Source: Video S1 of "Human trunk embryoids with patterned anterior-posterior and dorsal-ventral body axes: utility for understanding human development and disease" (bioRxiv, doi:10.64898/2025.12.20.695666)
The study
The authors grow 3D trunk embryoids from spheroids of human pluripotent stem cells and test how signalling conditions affect formation and patterning of trunk tissues.

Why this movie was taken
It is part of the basic description of the first protocol, hTEM.v1 (WNT agonist CHIR99021, FGF2, and BMP and NODAL inhibitors; from day 4, 4% Matrigel and retinal). Six panels (two rows of three) show embryoids in bright field merged with fluorescence. The line is probably the H9 dual reporter: PAX3:mClover3 (green; PAX3 is used as a somite and dorsal marker) and EBF2:mScarlet (red/orange; EBF2 is used as a marker of endotome, a somite compartment). Colours and line are inferred from the text; the caption gives only the title. Widefield 10x z-stacks, in-focus planes combined, every 30 or 60 min. Printed clock 0:00 to 70:00, read as hours:minutes; the start is probably about day 4. Scale bar in each panel, length not stated. Image levels may differ between times, so background green may not be signal.

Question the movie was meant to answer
How do the embryoid's shape, its internal structure and the two reporter signals change over time, and where?

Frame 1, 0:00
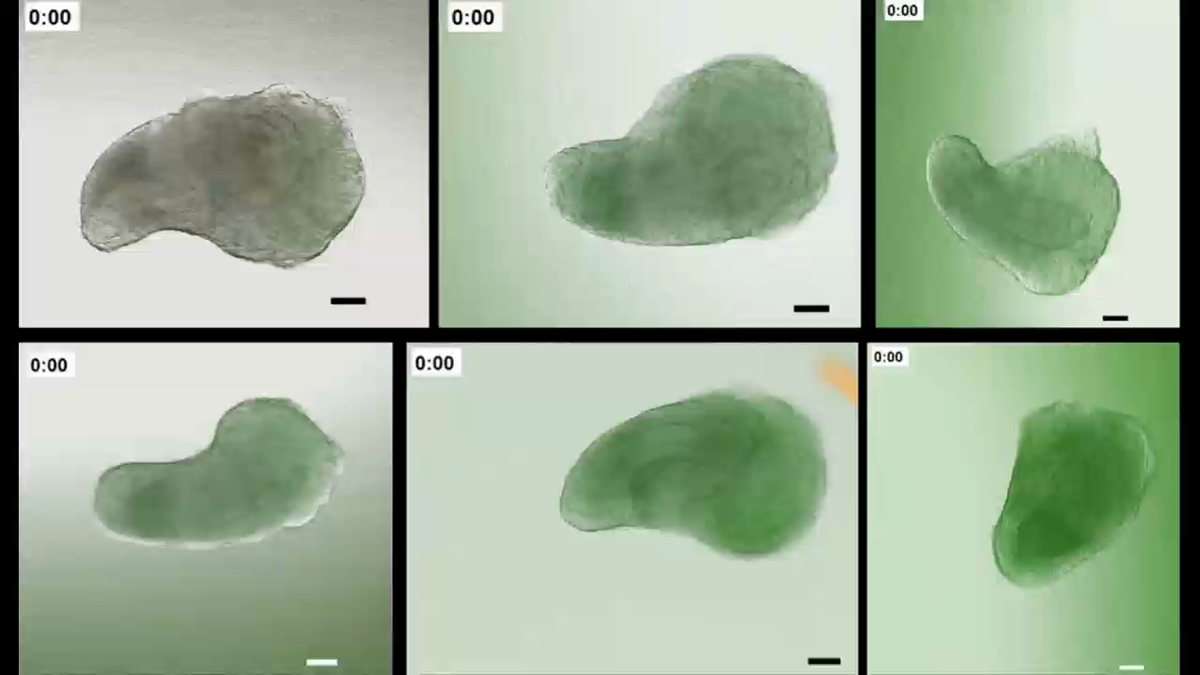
Each embryoid is a self-organising piece of human trunk tissue grown from a pluripotent spheroid. In embryos, WNT and FGF sustain posterior progenitors, including neuromesodermal progenitors, that feed both spinal cord and presomitic mesoderm as the axis lengthens. CHIR99021 and FGF2 mimic those signals here, while blocking BMP and NODAL disfavours lateral and endodermal fates. From day 4, retinal gives cells a substrate for making retinoic acid, which promotes differentiation, and Matrigel supplies matrix that helps mesoderm form epithelial somites. The movie asks whether tissue then elongates, segments and patterns: PAX3:mClover3 should report somite and dorsal identity, and EBF2:mScarlet the later endotome.

All six embryoids have already broken symmetry, most clearly where a narrow, smooth-edged protrusion extends from a bulkier body. The protrusion is probably the posterior, growing end, but no marker here proves it. Tissue is already heterogeneous inside, with a denser patch within several narrow ends and a rod-like core in the upper right embryoid, perhaps an early neural or mesodermal domain. No segment boundaries are evident, so somites have probably not formed. PAX3 reporter may be weakly and broadly on, but uneven background prevents certainty; no embryoid shows clear EBF2 signal, consistent with tissue preceding endotome specification.

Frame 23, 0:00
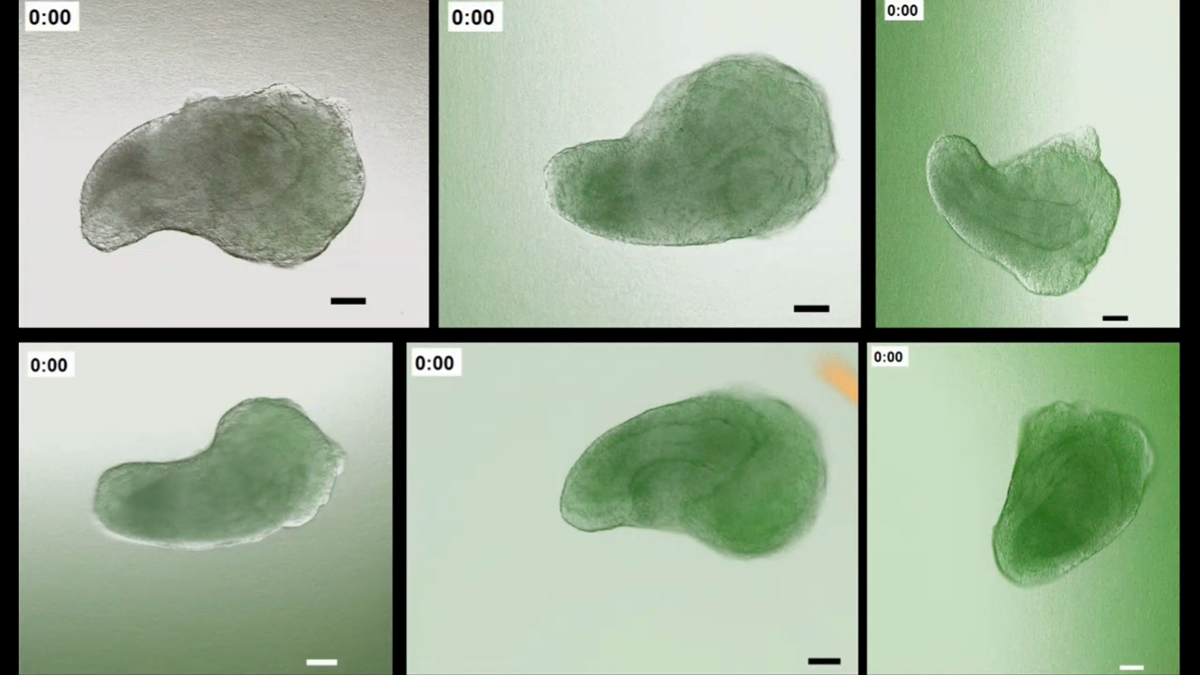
The embryoids have not moved on: the clock still reads 0:00 and every outline is unchanged, so the added internal detail comes from a clearer picture of the same moment, not from growth or differentiation.

That detail does show that the tissue is more organised than I first described. Curved internal boundaries run through the bulky bodies of several embryoids, not just alongside the rod-like core in the upper right one. They probably mark epithelial sheets or folded interfaces between tissue domains, such as neural epithelium against mesoderm, although bright field cannot identify them. They are long and continuous rather than repeated blocks, so they do not look like somite borders.

The upper left embryoid, which lies on a nearly neutral background, has faint PAX3 reporter signal biased toward its bulky end, away from the narrow tip. If real, this would fit more mature tissue lying opposite a posterior progenitor zone, but it is weak evidence.

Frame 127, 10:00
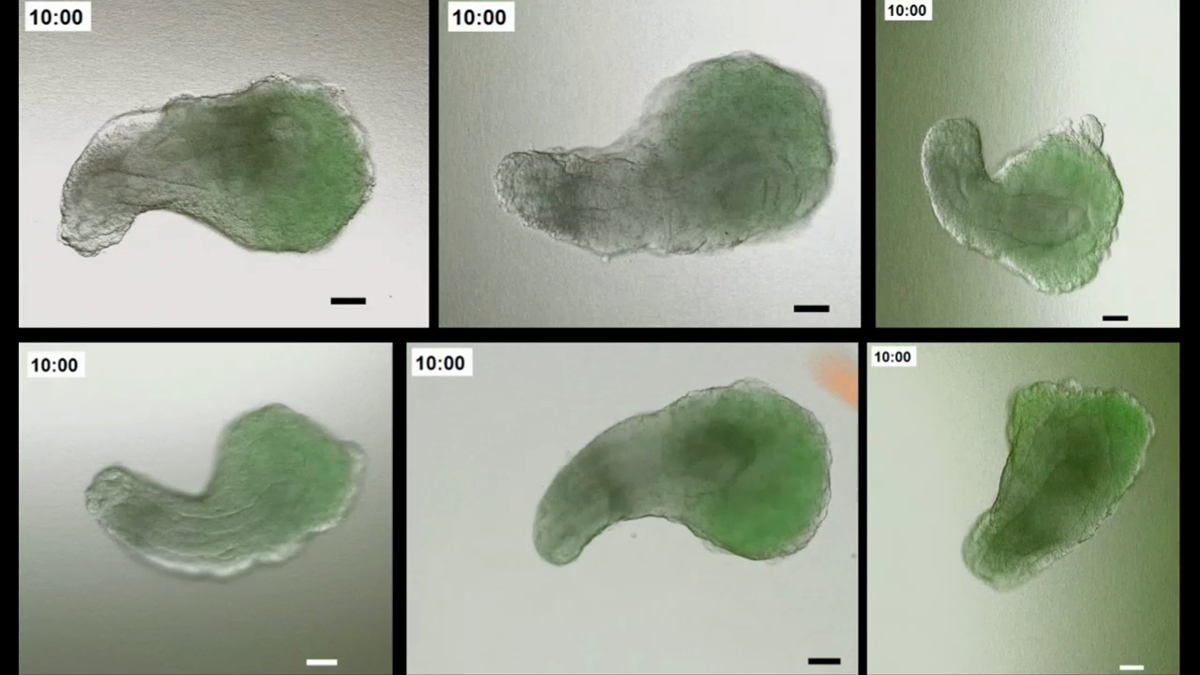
The embryoids are now elongating and patterning along the same axis. The narrow end pushes outward in all of them, by roughly a scale-bar length in most and furthest in the lower middle and upper middle ones, while the bulky end stays about the same size. The stalk behind the tip also slims and bends in several, notably the lower middle one, so cell rearrangement such as convergent extension probably adds to proliferation; single cells cannot be followed to test this.

The PAX3 reporter strengthens at the bulky end over several hours, clearest in the upper left embryoid, while the extending tip stays dim. Because the surrounding background fades meanwhile, this local rise is probably real, and it strengthens the earlier suggestion that differentiation begins opposite a posterior progenitor zone. The broad green at 0:00 was therefore largely background. The PAX3-positive cells could be early somitic mesoderm or dorsal neural tissue.

Long internal boundaries now run along the lower left stalk, but no repeated somite borders or EBF2 signal within tissue are evident.

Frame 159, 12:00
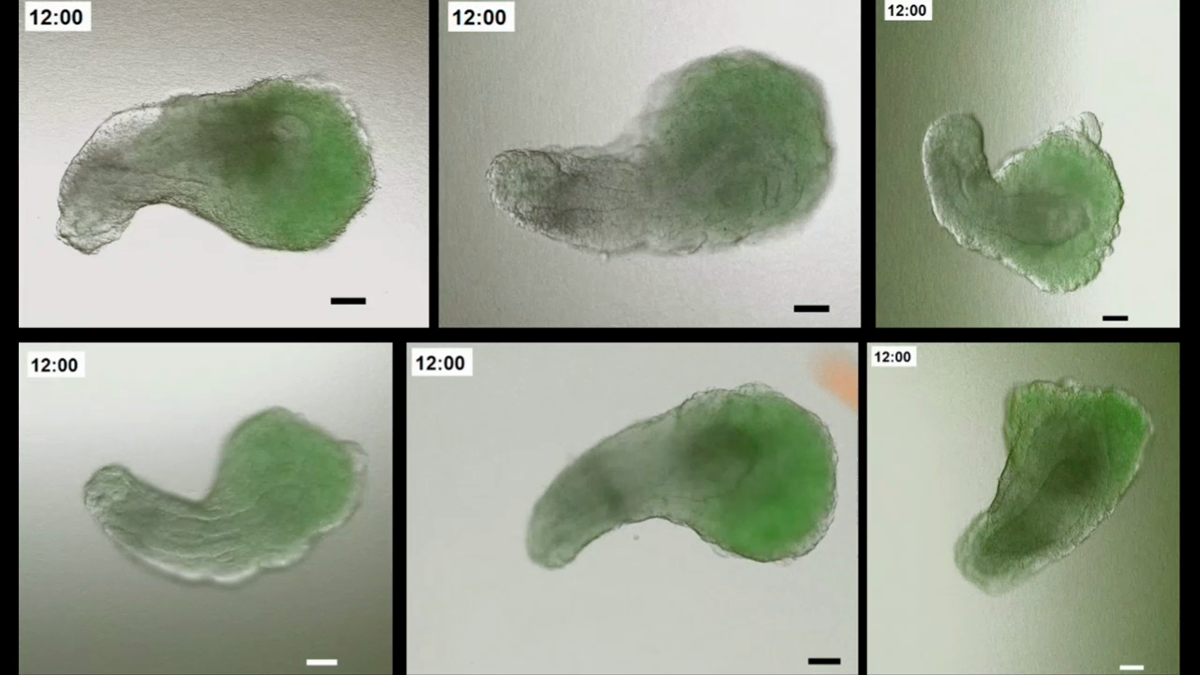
The embryoids keep lengthening while PAX3-expressing tissue builds up at the opposite end, so growth and differentiation are proceeding together in separate regions. Over these two hours the PAX3 reporter brightens most clearly in the bulky ends of the lower middle and upper left embryoids, without a matching rise in the narrow tips or the nearby background. More cells may be switching PAX3 on, or cells already expressing it may be accumulating mClover3. The signal is still a diffuse domain rather than blocks, so it does not distinguish early somitic mesoderm from dorsal neural tissue.

Extension holds its early pace: the lower middle tip gains about a third of a scale-bar length on its bulky end, and the other tips advance less. The lower middle embryoid becomes longer and slimmer overall, which fits continuing cell rearrangement, though a small rotation could contribute.

A rounded internal outline is now clearer in the upper left bulky end, perhaps a folded epithelium or small lumen. Regular somite borders and EBF2 signal within tissue remain absent.

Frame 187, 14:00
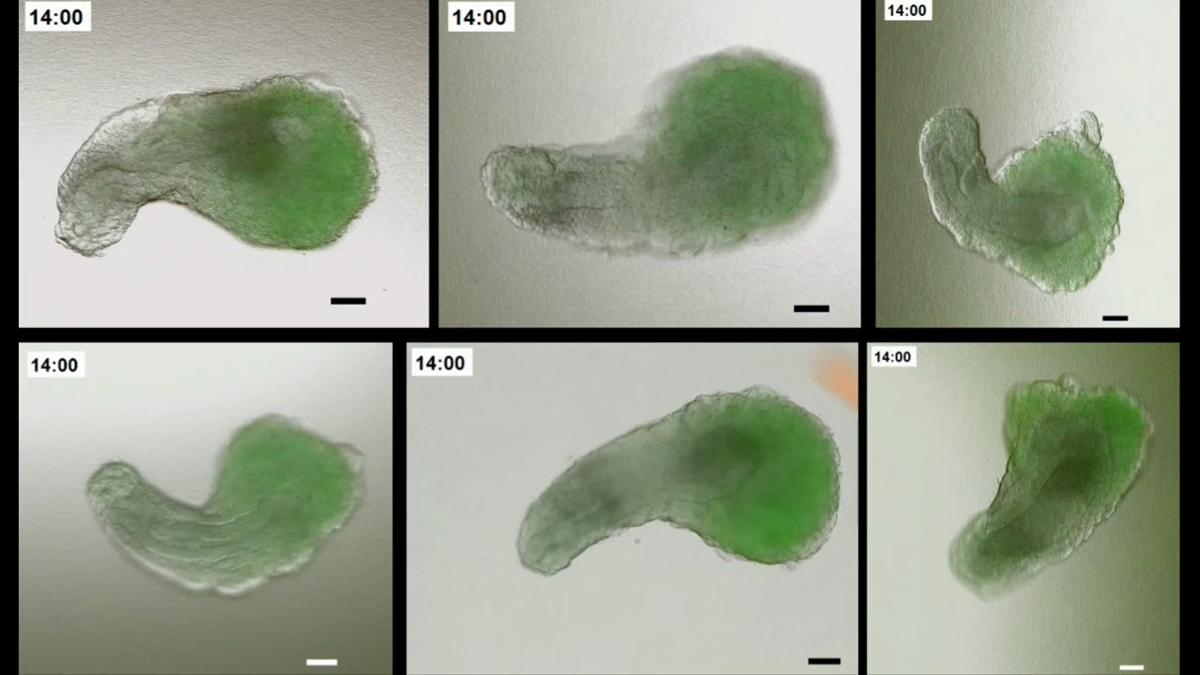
The PAX3-expressing domain is becoming stronger and more sharply bounded while the opposite end keeps growing. In the lower middle embryoid, the PAX3 reporter brightens and now fills most of the bulky end in a crescent, which stops along a curved internal boundary against a dimmer core continuous with the stalk. The upper middle bulky end also brightens, while its stalk stays dim.

This layout suggests two tissues rather than one smooth gradient of maturity. PAX3-positive tissue also lies around a dimmer core in the upper and lower right embryoids, so the core could be neural or still-immature axial tissue and the surrounding cells early somitic mesoderm. Dorsal neural identity remains possible, and the core's thickness may make it look dimmer.

Extension is modest and uneven: the lower middle tip advances most, the upper middle and both right-hand tips slightly, and the two left-hand ones hardly at all. The embryoids still show no clear repeated somite borders, and no EBF2 signal within tissue.

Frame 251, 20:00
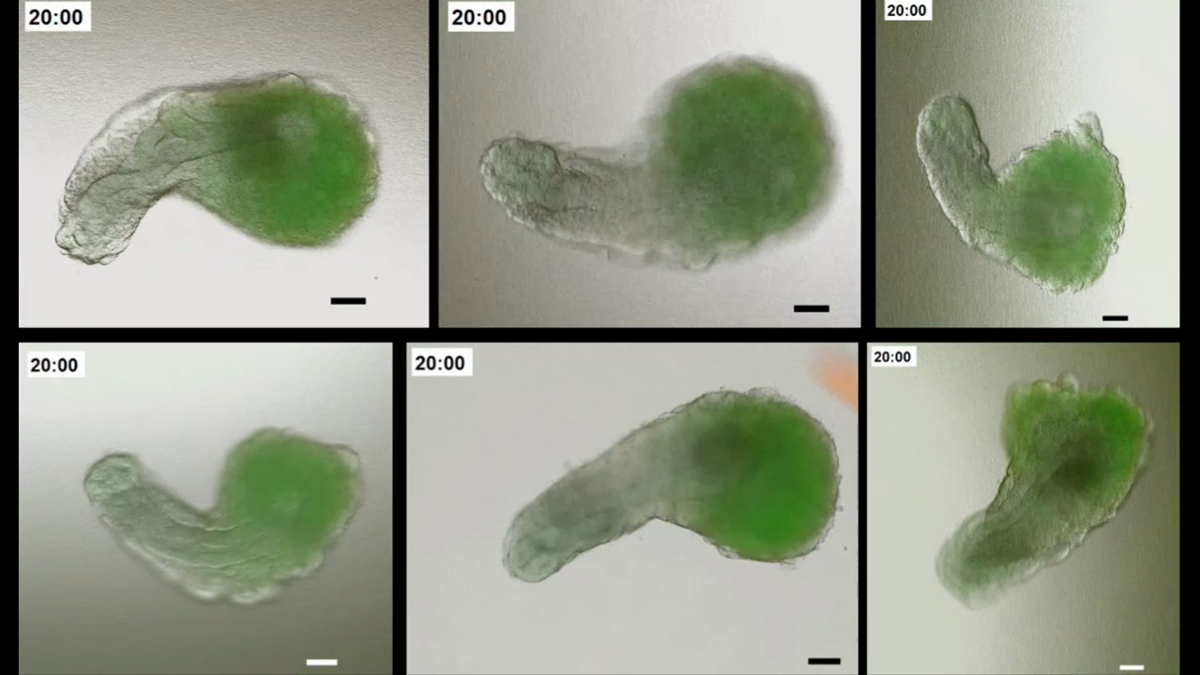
The embryoids widen the difference between their two ends: PAX3 expression builds up in the bulky end while the opposite end keeps extending and slimming. Four tips, in both right-hand embryoids and the lower left and lower middle ones, advance steadily by about half a scale-bar length, whereas the two remaining tips barely gain on their bulky ends. The tips are becoming distinct, rounded structures. The upper middle one is now a knob set off from a narrower neck, perhaps a compact tailbud-like growth zone, though without a progenitor marker that is a guess.

The PAX3 reporter strengthens in nearly every bulky end and stops fairly abruptly at the stalk in the upper middle and lower left embryoids. New stalk tissue is therefore not yet switching PAX3 on strongly. In both right-hand embryoids the core stays visibly dimmer while the tissue around it brightens, which keeps alive the reading of two tissues, an axial core and surrounding PAX3-positive cells, although thickness could still darken the core.

The lower left and lower right margins are scalloped, but at the surface only, so they do not establish somites. Faint warm tinges at some rims are too weak to count as EBF2 signal.

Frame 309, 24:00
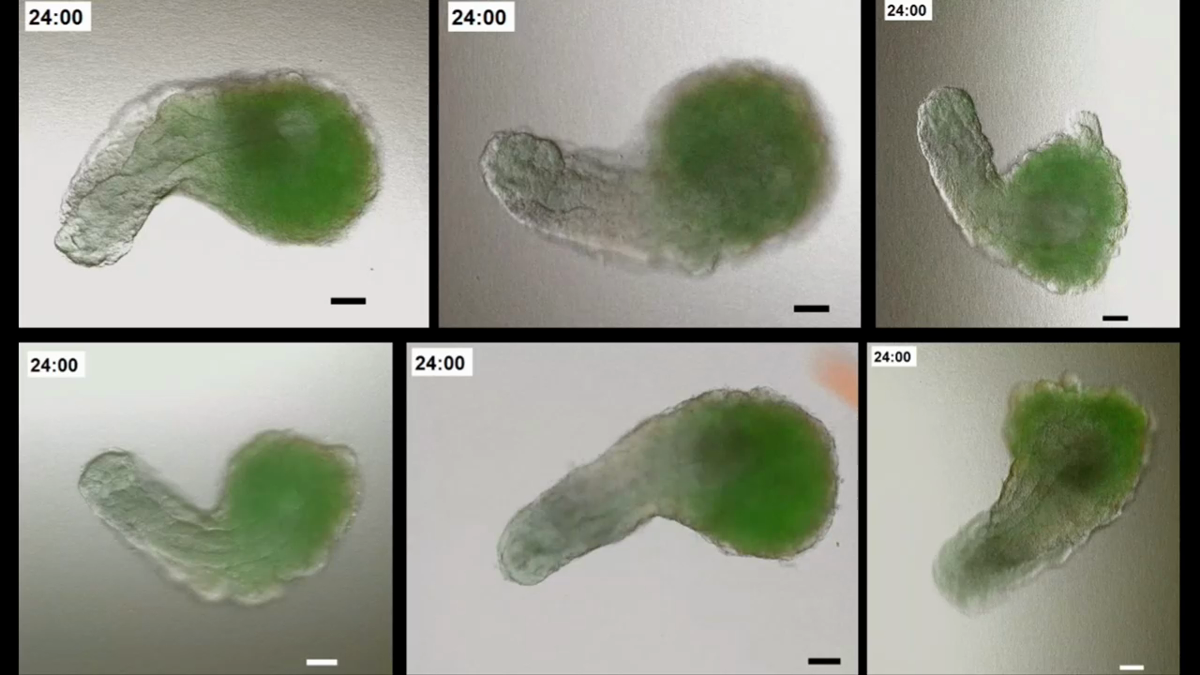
The embryoids keep extending at the narrow end, while the PAX3 domain holds its place rather than spreading after it. Extension is slow but consistent: both right-hand tips and the lower left tip each gain about a third of a scale-bar length, and the lower middle one less, as bulky ends stay the same size or, in the upper middle one, shrink a little. Growth therefore remains concentrated in or near the stalk, probably combining proliferation with cell rearrangement.

The PAX3 reporter creeps up until 22:00 and then dims by 24:00 in all six embryoids at once. Unconnected tissues are unlikely to lose expression together, and the fluorescent object lying beside the lower middle embryoid dims too, so this is an imaging shift rather than biology. The new stalk remains dim, so its cells have probably not yet matured enough to express PAX3 strongly.

In the upper left stalk, a pale outer layer now separates more clearly from the inner tissue, and a curved border sharpens between the upper middle knob and neck. These suggest tissue layers or an epithelial fold, not a series of somites. Faint warm rims persist, but the level shift makes EBF2 expression uncertain.

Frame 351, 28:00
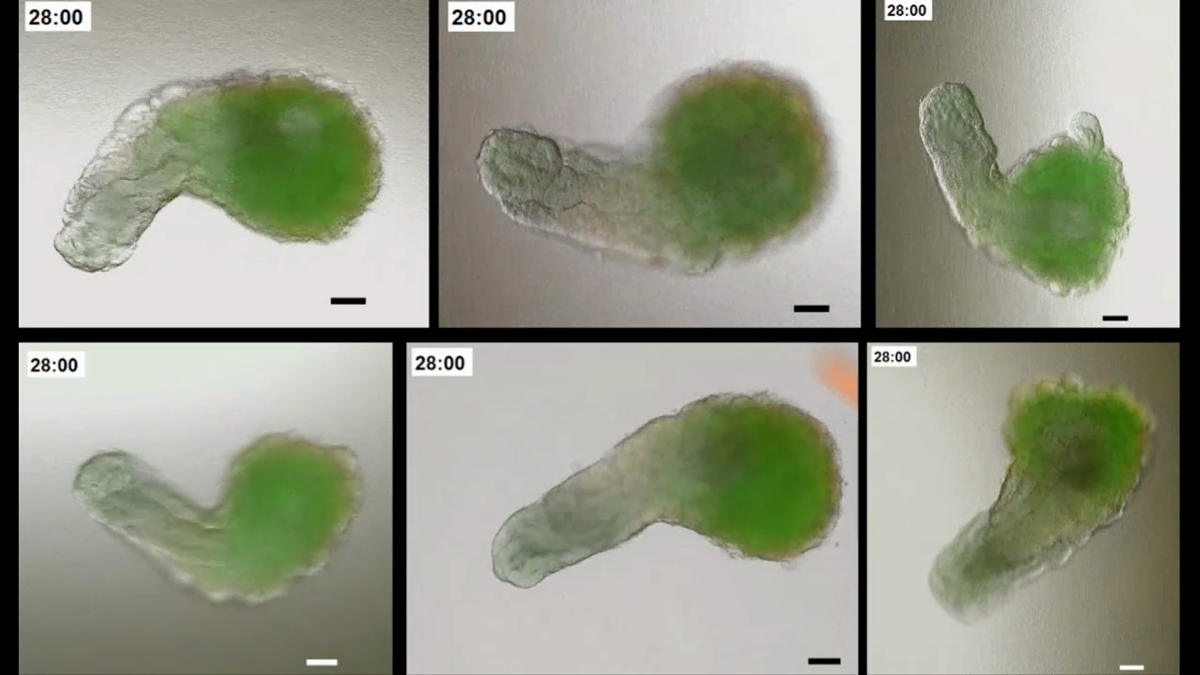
The embryoids continue to mature at the bulky end while the stalk adds a little length, and the first credible sign of EBF2 expression appears. A warm rim now follows the outer margin of the bulky end in most embryoids, clearest in the upper left, lower middle and lower right, and is missing from the growing tips. This suggests that a thin surface population is starting to express EBF2, perhaps early endotome in the oldest tissue. A fainter tinge also reaches along one flank of the lower middle stalk, so EBF2 may not be limited to the bulky end. The signal is still faint, and edge colour or tint shifts could contribute.

PAX3 reporter is brighter in all six bulky ends than at 24:00, but they recover together from a shared dimming, so imaging levels explain much of this. The stalks stay dim.

Most tips advance only slightly, so extension is slow. In the upper left stalk, the pale outer layer bulges into rounded lobes. These could be small epithelial vesicles, early blocks or loosening surface cells.

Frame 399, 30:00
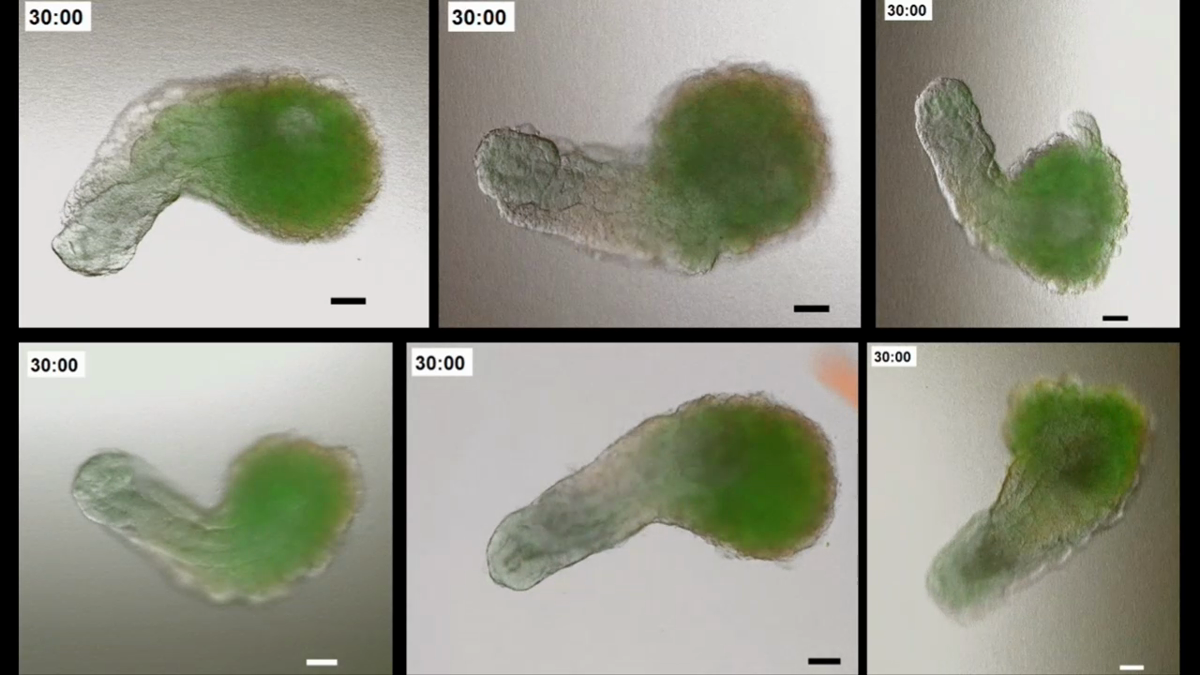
The embryoids hold their two territories, with a faint EBF2 rim around the bulky end and slow lengthening of the stalk. The rim looks redder around the upper middle and lower middle bulky ends mainly because PAX3 reporter dims beneath it; the EBF2 signal itself does not rise in these two hours. Its persistence in the same place still supports a thin surface population switching EBF2 on in the oldest tissue. A rim position alone cannot show that these cells are endotome, because no somites are yet visible.

The PAX3 dimming occurs in all six embryoids together, as it did at 24:00, so it reflects imaging level and not loss of PAX3.

The upper right, upper left and lower right tips advance slightly. In the upper left stalk, the rounded lobes look softer but keep their places, so focus is the likelier cause than disappearance.

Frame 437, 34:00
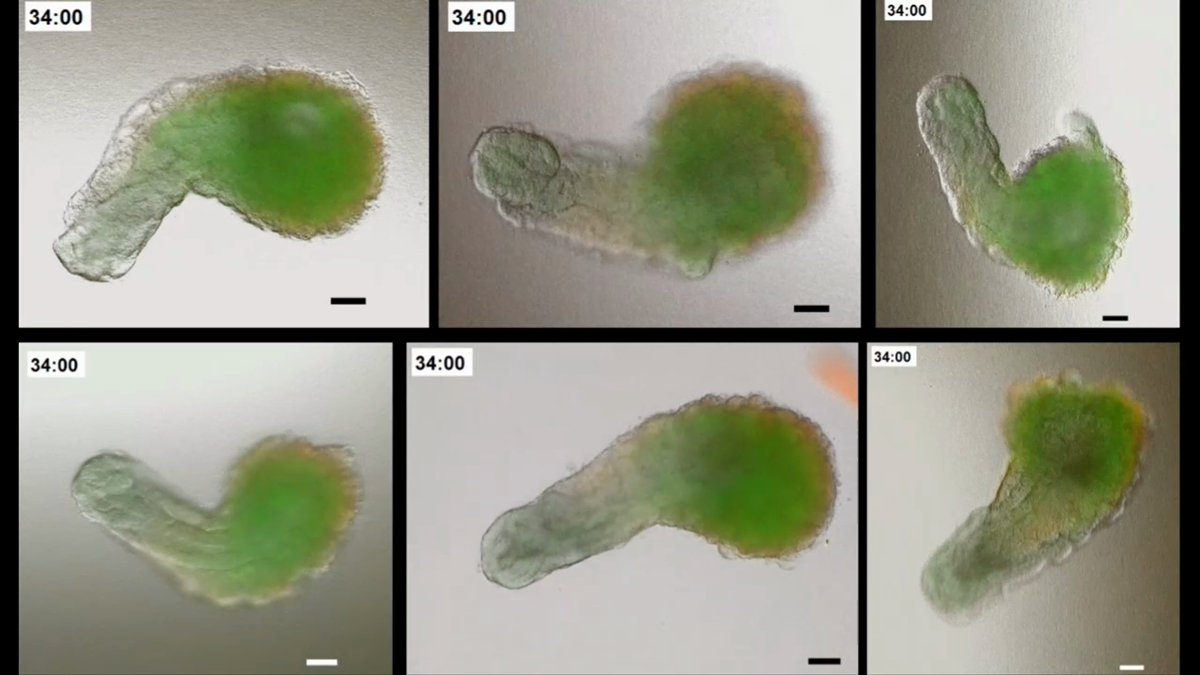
The EBF2-expressing population is becoming more convincing, and it is not only a cap. EBF2 reporter brightens around the outer bulky end of every embryoid, strongly in the lower right, lower middle and upper middle ones and weakest in the upper right. In the upper middle one it broadens into small patches. In the lower right embryoid a separate warm patch now shows at the base of the stalk, so EBF2 expression has probably begun in stalk tissue there. The tips remain without it and the nearby background does not redden to match, so tint alone is a poor explanation, though endotome identity remains unproven.

PAX3 reporter also looks brighter in all bulky ends, and extends a little into the upper left stalk's base. This arrives together across panels at 34:00, so a level change contributes, but it argues against PAX3 loss after 30:00.

Extension continues slowly, most in the lower right embryoid, with smaller advances in the upper left and lower middle ones. Rounded bulges along one flank of the lower right embryoid become more distinct; they could be early segments or surface outgrowths, as no borders cross the tissue.

